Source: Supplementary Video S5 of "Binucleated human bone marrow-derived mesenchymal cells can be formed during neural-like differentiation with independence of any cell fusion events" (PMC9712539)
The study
The authors culture mesenchymal stromal cells from the bone marrow of healthy human donors, put them in neural induction medium (serum-free, with retinoic acid, dibutyryl cAMP, BDNF, GDNF and IGF-1), and follow cell shape and nuclei by time-lapse microscopy.

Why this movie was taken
It belongs to the part of the study that follows the shape of individual cells over time during induction. Cells were at passage 3–4, on collagen IV, in gridded imaging dishes. The view is a single transmitted-light panel that looks like phase contrast; no fluorescence is evident in the frames seen. The cultures were transfected with the nuclear marker histone H2B-GFP. A white arrow in the first frame appears to point out a cell to follow. The bright vertical line may be a dish grid mark (not stated). Images were taken every 30 min within the first 71 h after induction medium was added; no clock or scale bar is visible in the frames seen, and the exact span of this clip is not given.

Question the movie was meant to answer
How does the shape of individual cells change over time in neural induction medium, and do these cells divide?

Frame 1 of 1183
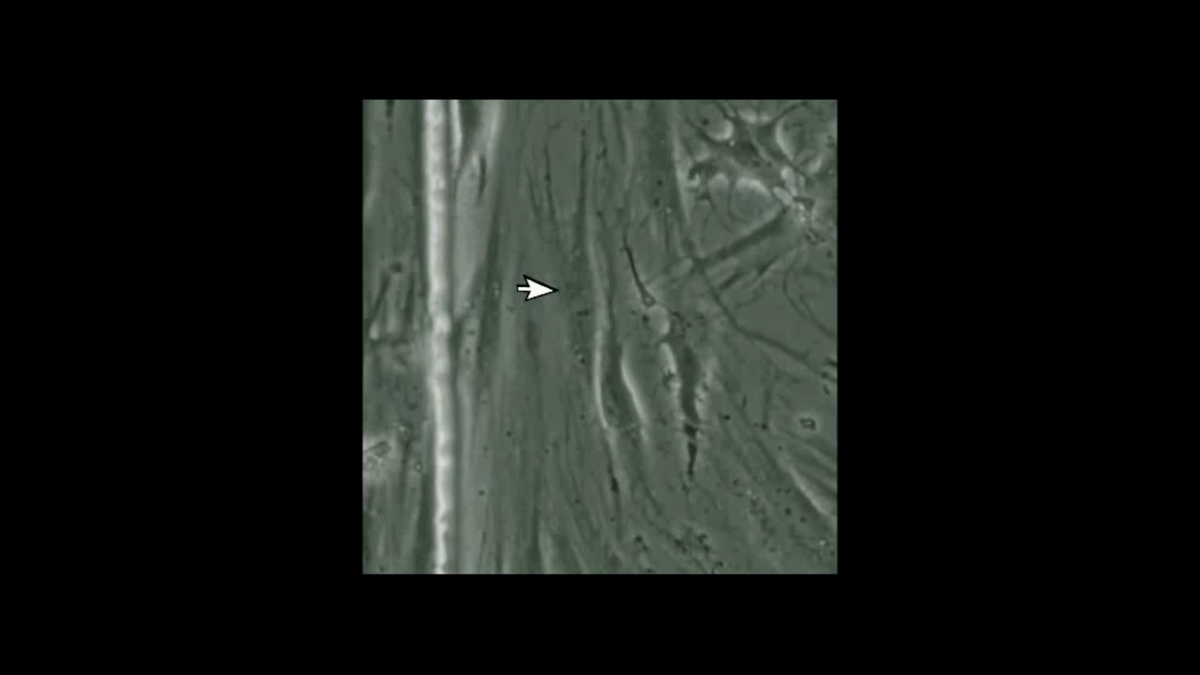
These are human bone-marrow mesenchymal stromal cells, fibroblast-like cells that normally spread thin on their matrix, here collagen IV, held out by integrin adhesions and tensioned by actomyosin stress fibres. The induction medium withdraws serum, whose lipids normally keep RhoA and contractility high, and adds dibutyryl cAMP, which in other cells activates PKA and dampens RhoA. Retinoic acid and the growth factors act more slowly, largely through transcription. A cell could therefore look neuron-like quickly by retracting around its anchored points, or later by actively growing processes. Following single cells tests which occurs, whether the shape lasts, and whether the cells divide, which would normally require rounding up.

At this point the population is mixed. Most cells are still flat and stretched in parallel, so thin that their borders blur together and long streaks, probably stress fibres or cell edges, run along them. The arrow marks a cell in this spread state. A few neighbours are narrower, with phase-bright edges that suggest thicker bodies, and one has a fine, dark process. Another has concave margins between branching arms, as expected when cytoplasm pulls back between adhesions. A small round body beside the slender cell could be a bleb or retracted cytoplasm; no clear dividing cell is visible.

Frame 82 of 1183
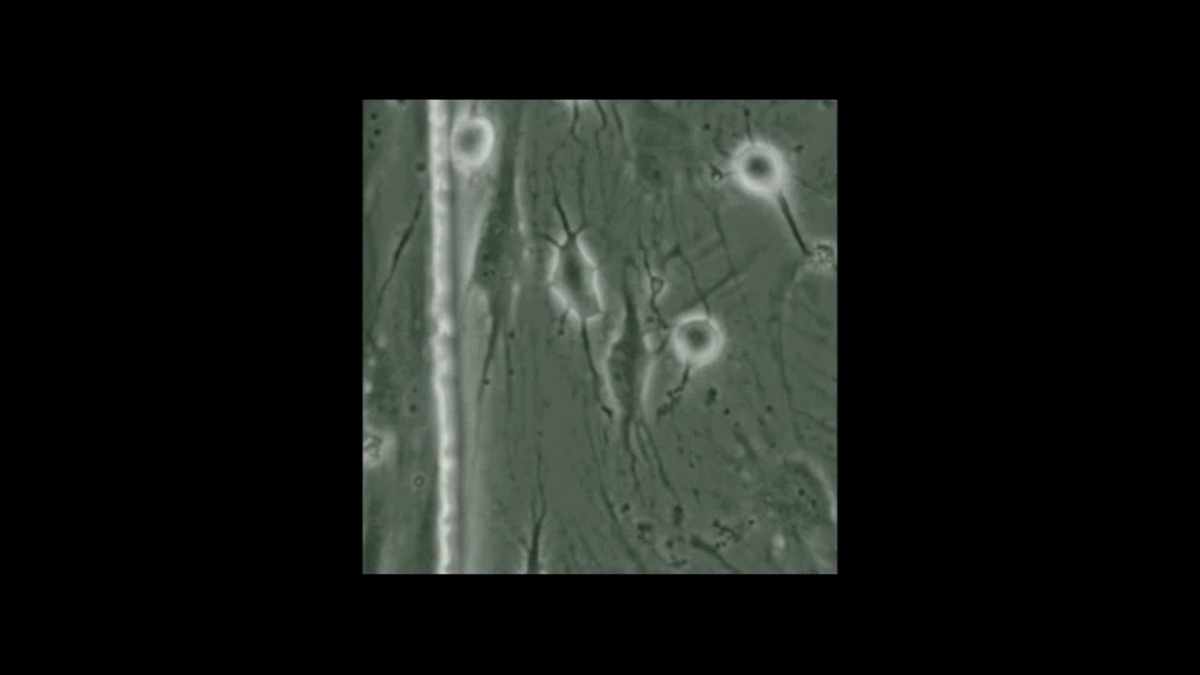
The cells are pulling in from their spread shape one after another, so the first neuron-like outlines come from retraction. The branched cell with concave margins collapses first, into a phase-bright sphere on a few thin arms within about 1 h. The cell at the top beside the grid line rounds next, by about 3.5 h, and the slender cell shortens and then rounds by about 4.5 h, while another cell by the grid line only tapers. The arrowed cell stays flat until late, then within one 30-min interval condenses into a narrow body with scalloped edges and fine processes at both ends. These processes lie along ground the cell seems to have covered, so they are probably retraction fibres and tapered remnants still held by integrin adhesions.

In HeLa cells, partial loss of adhesion is enough to start actomyosin-driven rounding that leaves retraction fibres behind (PMC10165398); cAMP signalling and serum withdrawal could start the same sequence here. The staggered timing suggests each cell has its own threshold. Rounding also occurs in mitosis, but no furrow or daughter pair appears, and the first cell stays round without dividing. Stress cannot be excluded.

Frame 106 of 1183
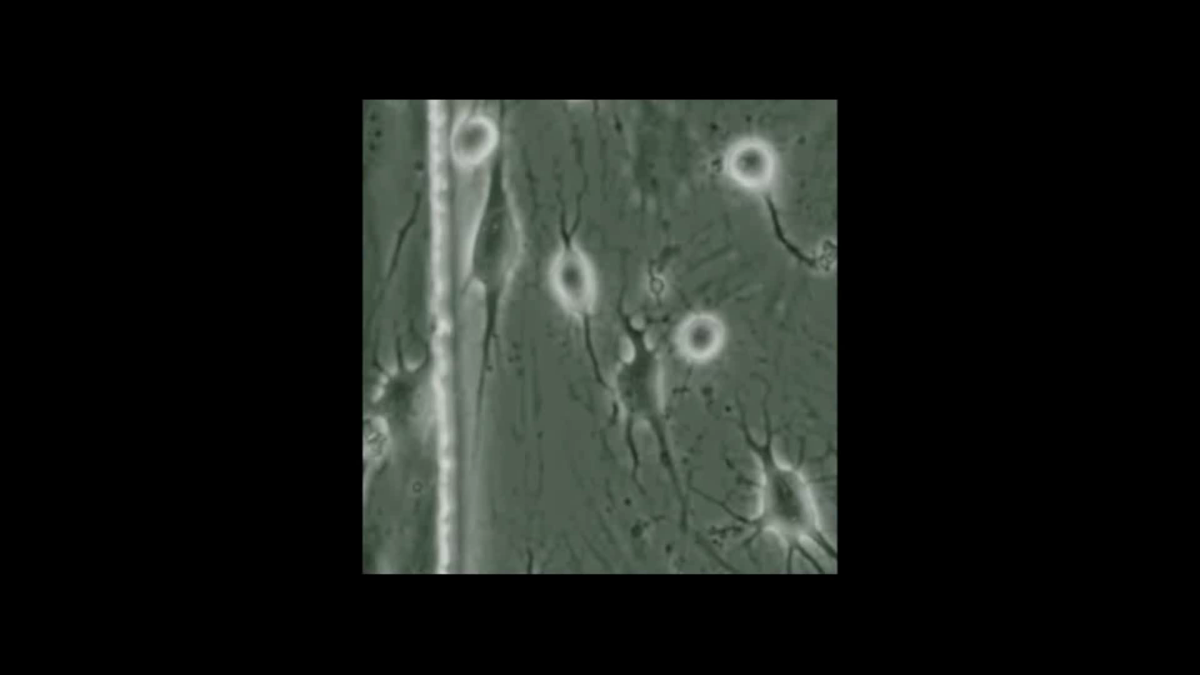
Retraction spreads to cells that were still flat, and it is abrupt. The broad cell in the lower right corner collapses between consecutive images into a dark body with bright concave margins strung between arms, then narrows and thickens within a ring of fine radial processes. So many processes appearing at once as the margin withdraws fits cytoplasm pulled in around surviving adhesions, not outgrowth. A cell across the grid line follows with similar scallops, as does the upper end of the cell below the arrowed one.

The arrowed cell goes a step further: its scalloped outline relaxes into a smooth oval that keeps processes at both poles, probably because the lateral adhesions released first and cortical tension rounded the body. The sphere to its right loses its thin tail, and the first cell to round loses side arms while its remaining tail bends, suggesting slack. These neuron-like arms therefore look like transient remnants so far. No cell divides, so the rounding does not look mitotic.

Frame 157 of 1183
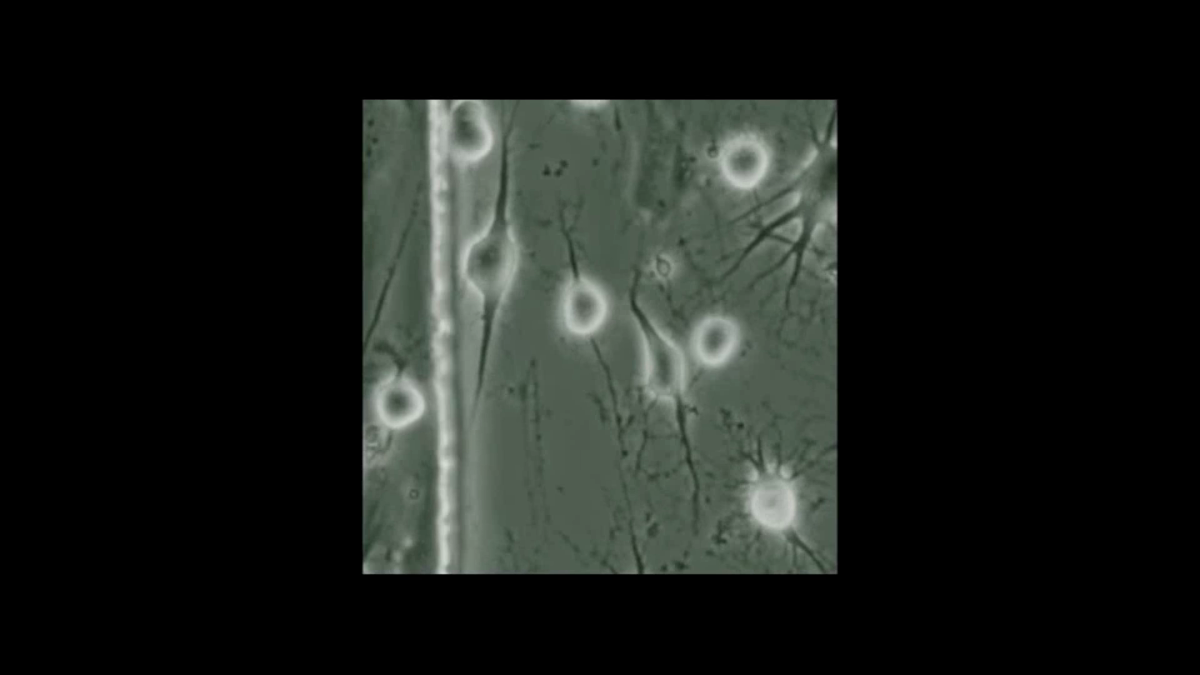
Retraction proves reversible: the cell below the arrowed one, already scalloped, spreads flat again, losing its bright margins and upper concavities, then narrows a second time into a tapered body with a long trailing process. Adhesion and cortical tension therefore seem to be in competition, and this cell probably sits near the balance point.

Elsewhere tension wins. The cell across the grid line goes from scalloped to oval to nearly round, and the star-shaped cell at lower right loses most arms and ends as a bright, thickened ball with small scallops or blebs. The arrowed cell rounds too, its forked upper process merging into one stalk as the body slides toward the lower process, which suggests uneven pull from its remaining anchors. A flat cell at upper right now withdraws, leaving thick branching arms, while the first rounded cell loses its last obvious tail. The slender cell by the grid line compacts but keeps two polar processes. No rounded cell divides.

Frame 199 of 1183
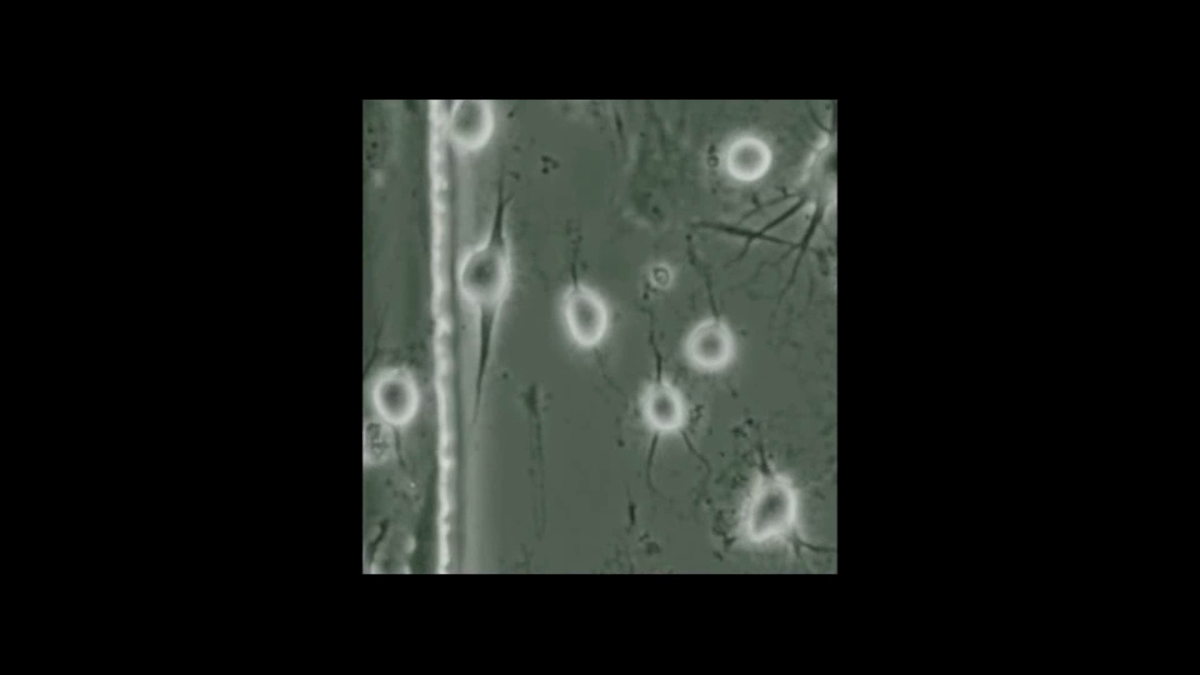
The population is mostly finishing its collapse, but new extension may now be starting. The cell below the arrowed one gives up its second tapered shape in a quick contraction and becomes a rounded body. Its upper process thins while its two lower ones curve as the body shifts toward them, suggesting slack rather than outgrowth. The arrowed cell's long lower process shortens to a faint stub, leaving dark fragments along its old path, so it probably both withdrew and broke. The slender cell's upper process also shortens.

By contrast, the round cell to the right of the arrowed one gains a long, thin process pointing upward, where none was evident before, and the branched cell at upper right extends an arm toward its tip. These are the first candidates for active process growth, probably cytoskeleton-driven, although a remnant coming into view is possible. The lower-right ball becomes angular and the cell across the grid line elongates, so rounded bodies remain plastic. None divides.

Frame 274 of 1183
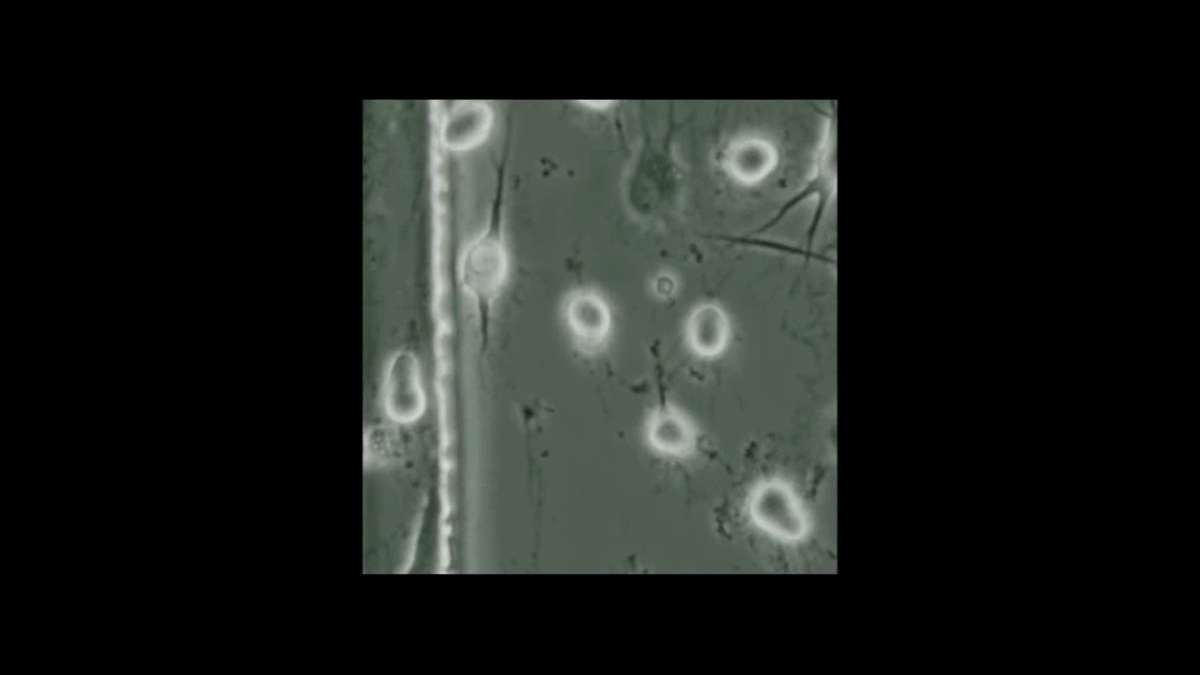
The rounded cells are shedding their last anchors, and what follows is shape fluctuation of the body rather than outgrowth. The cell to the right of the arrowed one loses its long upward process, which turns patchy and fades. This weakens my earlier suggestion of active growth, since a short-lived remnant now fits better. The cell below the arrowed one loses nearly all of both lower processes and its upper one becomes beaded, while the lower-right cell smooths into an egg.

The arrowed cell, now nearly bare, pushes out a pale bulge that vanishes and later returns. The cell below it bends out a blunt finger to one side for a single 30-min image, and the cell across the grid line holds a larger upper lobe for hours, making it pear-shaped. Ordinary blebs usually retract within minutes, so a lobe held this long is more likely the nucleus: in H2B-GFP-labelled cultures under neural induction, the nucleus moves inside the rounded cell and pushes out lobes that come and go (PMC10848534). No nuclear signal is shown here, so cortical blebbing remains possible. Early death can also cause blebbing, but no body breaks up, and the pear's waist never divides it.

Meanwhile, the flat cell at top centre begins to withdraw with concave margins, and the upper-right cell prunes its fine branches. The slender cell's upper process lengthens while its lower one shortens, making it the remaining growth candidate.

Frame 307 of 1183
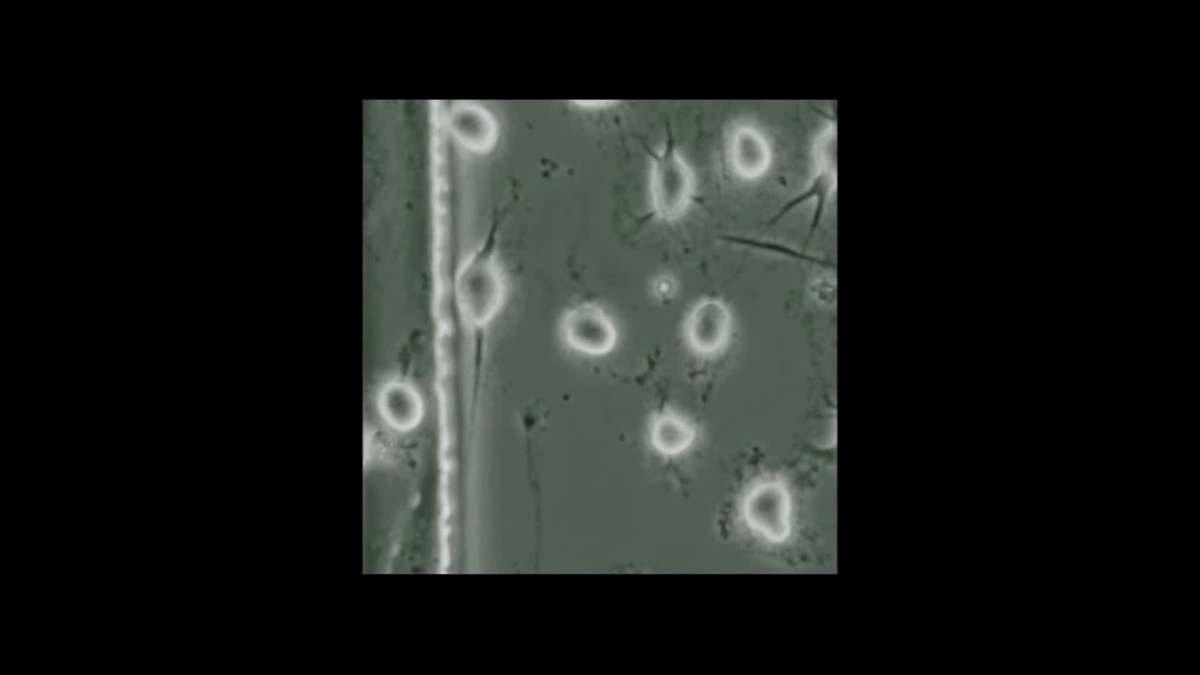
The flat cell at top centre now collapses, while the slender cell by the grid line re-extends a process along ground it held before. The collapsing cell releases unevenly: bright concave scallops open above and to one side, then the opposite flank gives way. It ends as a narrow body with a forked upper stalk and short side spikes, leaving a faint footprint where it had spread. These processes are again remnants of retraction.

The slender cell behaves differently. Its upper process, my earlier growth candidate, shortens, while its lower process lengthens well beyond its recent tip even as the body moves the same way. Retraction alone would not advance that tip, but the process follows nearly the line of the lower process this cell drew in hours earlier and ends about where that one ended. Cytoplasm refilling a surviving fibre therefore fits as well as active growth by actin and microtubules. The body also briefly spreads into a triangle, suggesting temporary new adhesion.

The arrowed cell absorbs its bulge and becomes a tilted oval, and the pear-shaped cell rounds without splitting, as expected if a nucleus that had pushed out the lobe settled back into the body, though a reversible bleb is possible. No division is visible.

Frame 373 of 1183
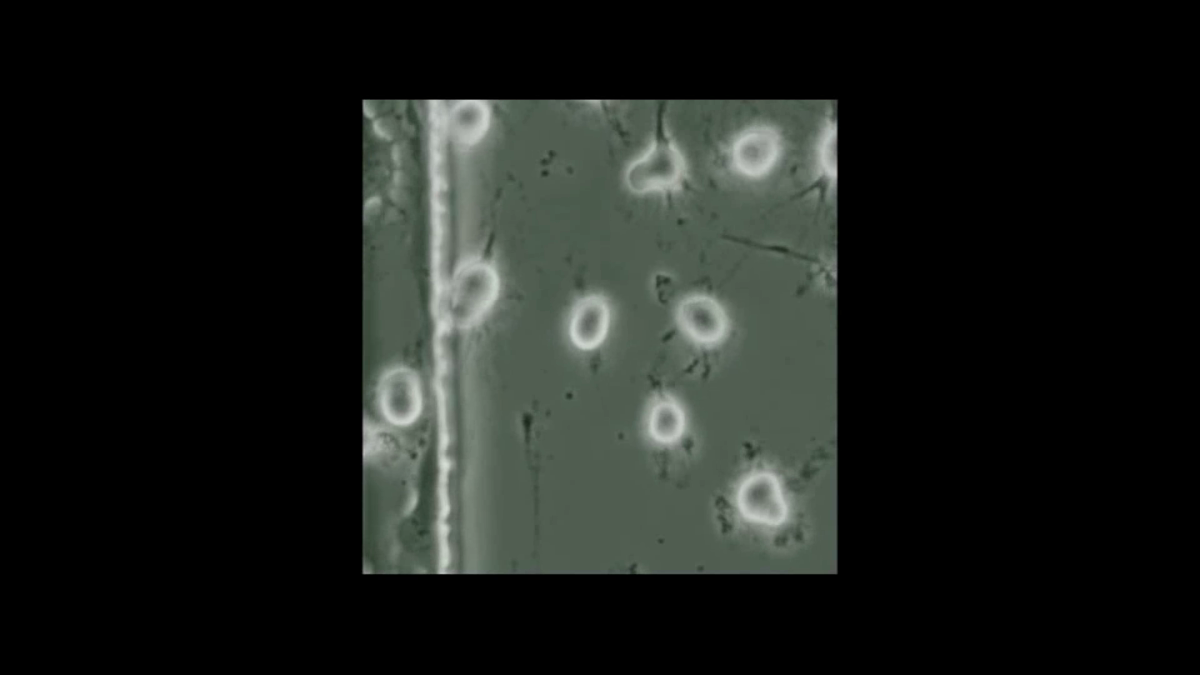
The slender cell draws in the lower process it had just re-extended, so that process was not a stable neurite. It bends, shortens to a faint stub and vanishes, while the upper one thins and the body rounds up against the grid line. Whether it was newly grown or a refilled fibre, it was not stabilised, perhaps for lack of lasting adhesion or microtubule support.

The top-centre cell loses side spikes, and its forked upper stalk becomes single. A smooth lobe then swells steadily over about 3 h from its lower flank, on the side where anchors have gone. It far outlasts an ordinary bleb, so it probably holds a displaced nucleus, as in labelled cells of this kind (PMC10848534), although slow flow of cytoplasm into a weakened region is possible without a nuclear signal. The cell across the grid line bulges at its top and soon rounds again.

The small round body abruptly gives way to dark fragments, so it probably burst or collapsed. Late on, bright scallops open beyond the grid line at upper left, where a flat cell is only now retracting. No rounded cell divides.

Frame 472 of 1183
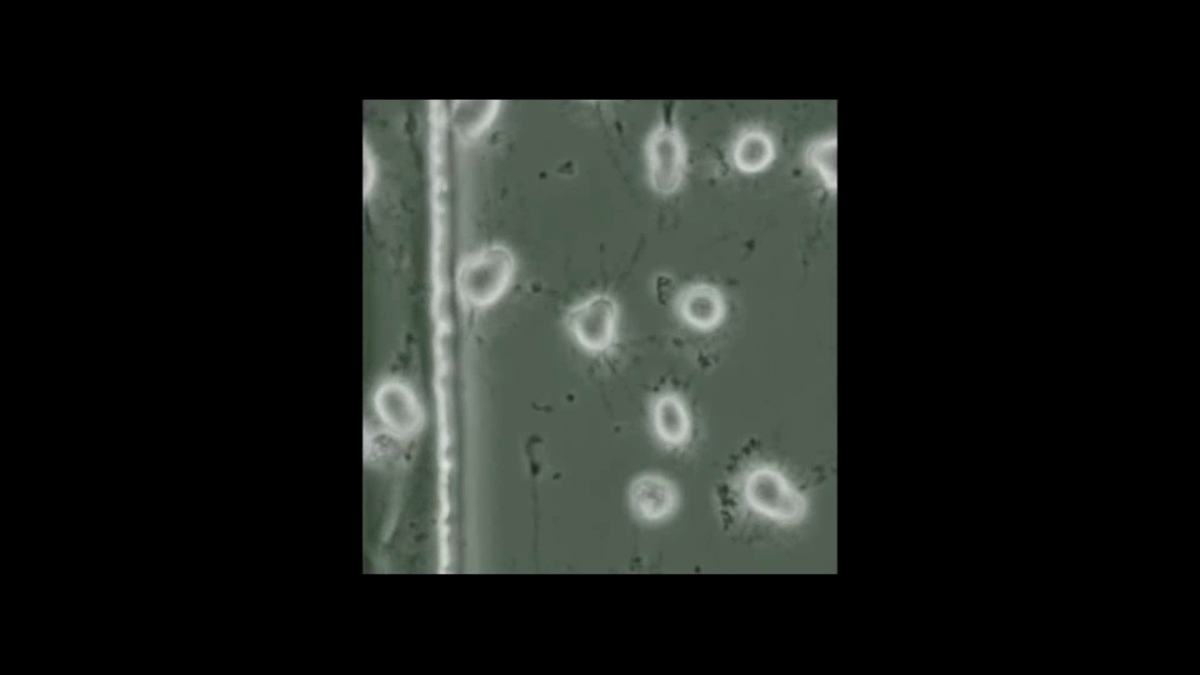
Almost every cell has now retracted, and their bodies keep reshaping through lobes that come and go. The slender cell bulges at its upper end, then its lower, then its upper again, as expected if the nucleus moves around inside the rounded cell and pushes out its surface, as labelled nuclei do under the same kind of induction (PMC10848534); cortical pressure alone is the alternative. The top-centre cell's lobe merges into the body, which elongates in line with its one remaining stalk. The lower-right cell builds a paler, lasting lobe, but it never separates, so this is not division. At upper left the flat cell withdraws, leaving branched dark residues.

The arrowed cell changes differently: nearly bare and oval for most of the interval, it abruptly becomes angular with many long, fine radial processes. These could be new actin-driven filopodia, or retraction fibres left by a brief, missed re-spreading.

A mottled round body appears near the lower-right cell without footprint or processes, is gone in the next image and then reappears nearby. It probably drifts as a loose, perhaps dying cell, since no neighbour is seen splitting to produce it.

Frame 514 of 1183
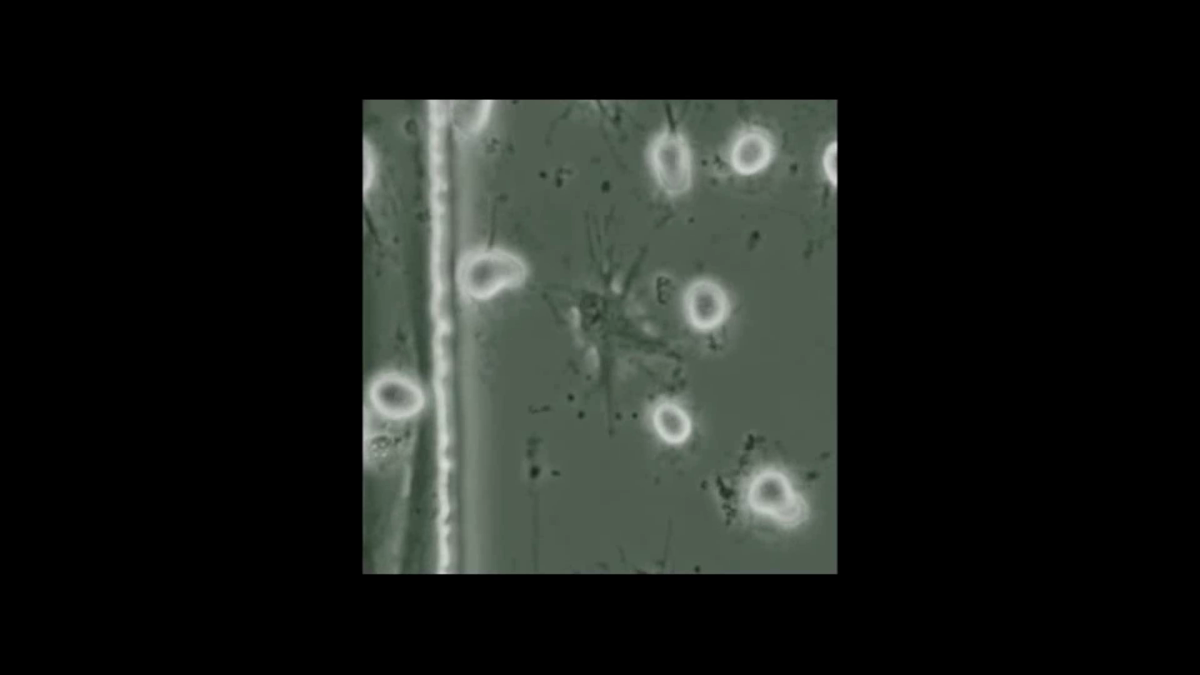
The arrowed cell breaks from the rounded pattern: it thickens its radial processes, then abruptly loses its bright, tall body. The lower process already reached nearly its final length when faint, so it mainly gains width as the body becomes angular and dark-centred. That favours cytoplasm filling pre-existing fibres over tip growth. In cells leaving mitosis, daughters re-spread along retraction fibres, which keep a memory of the earlier shape (PMC7614879).

The body then flattens within one 30-min interval into a star of dark arms, with a webbed fan and a small granular centre, perhaps the nucleus. Rapid re-spreading fits the earlier thickening, but membrane rupture and collapse could also explain the sudden flattening; later movement or renewed retraction would show that it is alive.

The mottled body vanishes without residue, supporting a loose, drifting cell. The slender cell's lobe swings sideways and a fine upper process appears, while the lower-right cell's lobe stays attached. No division is visible.

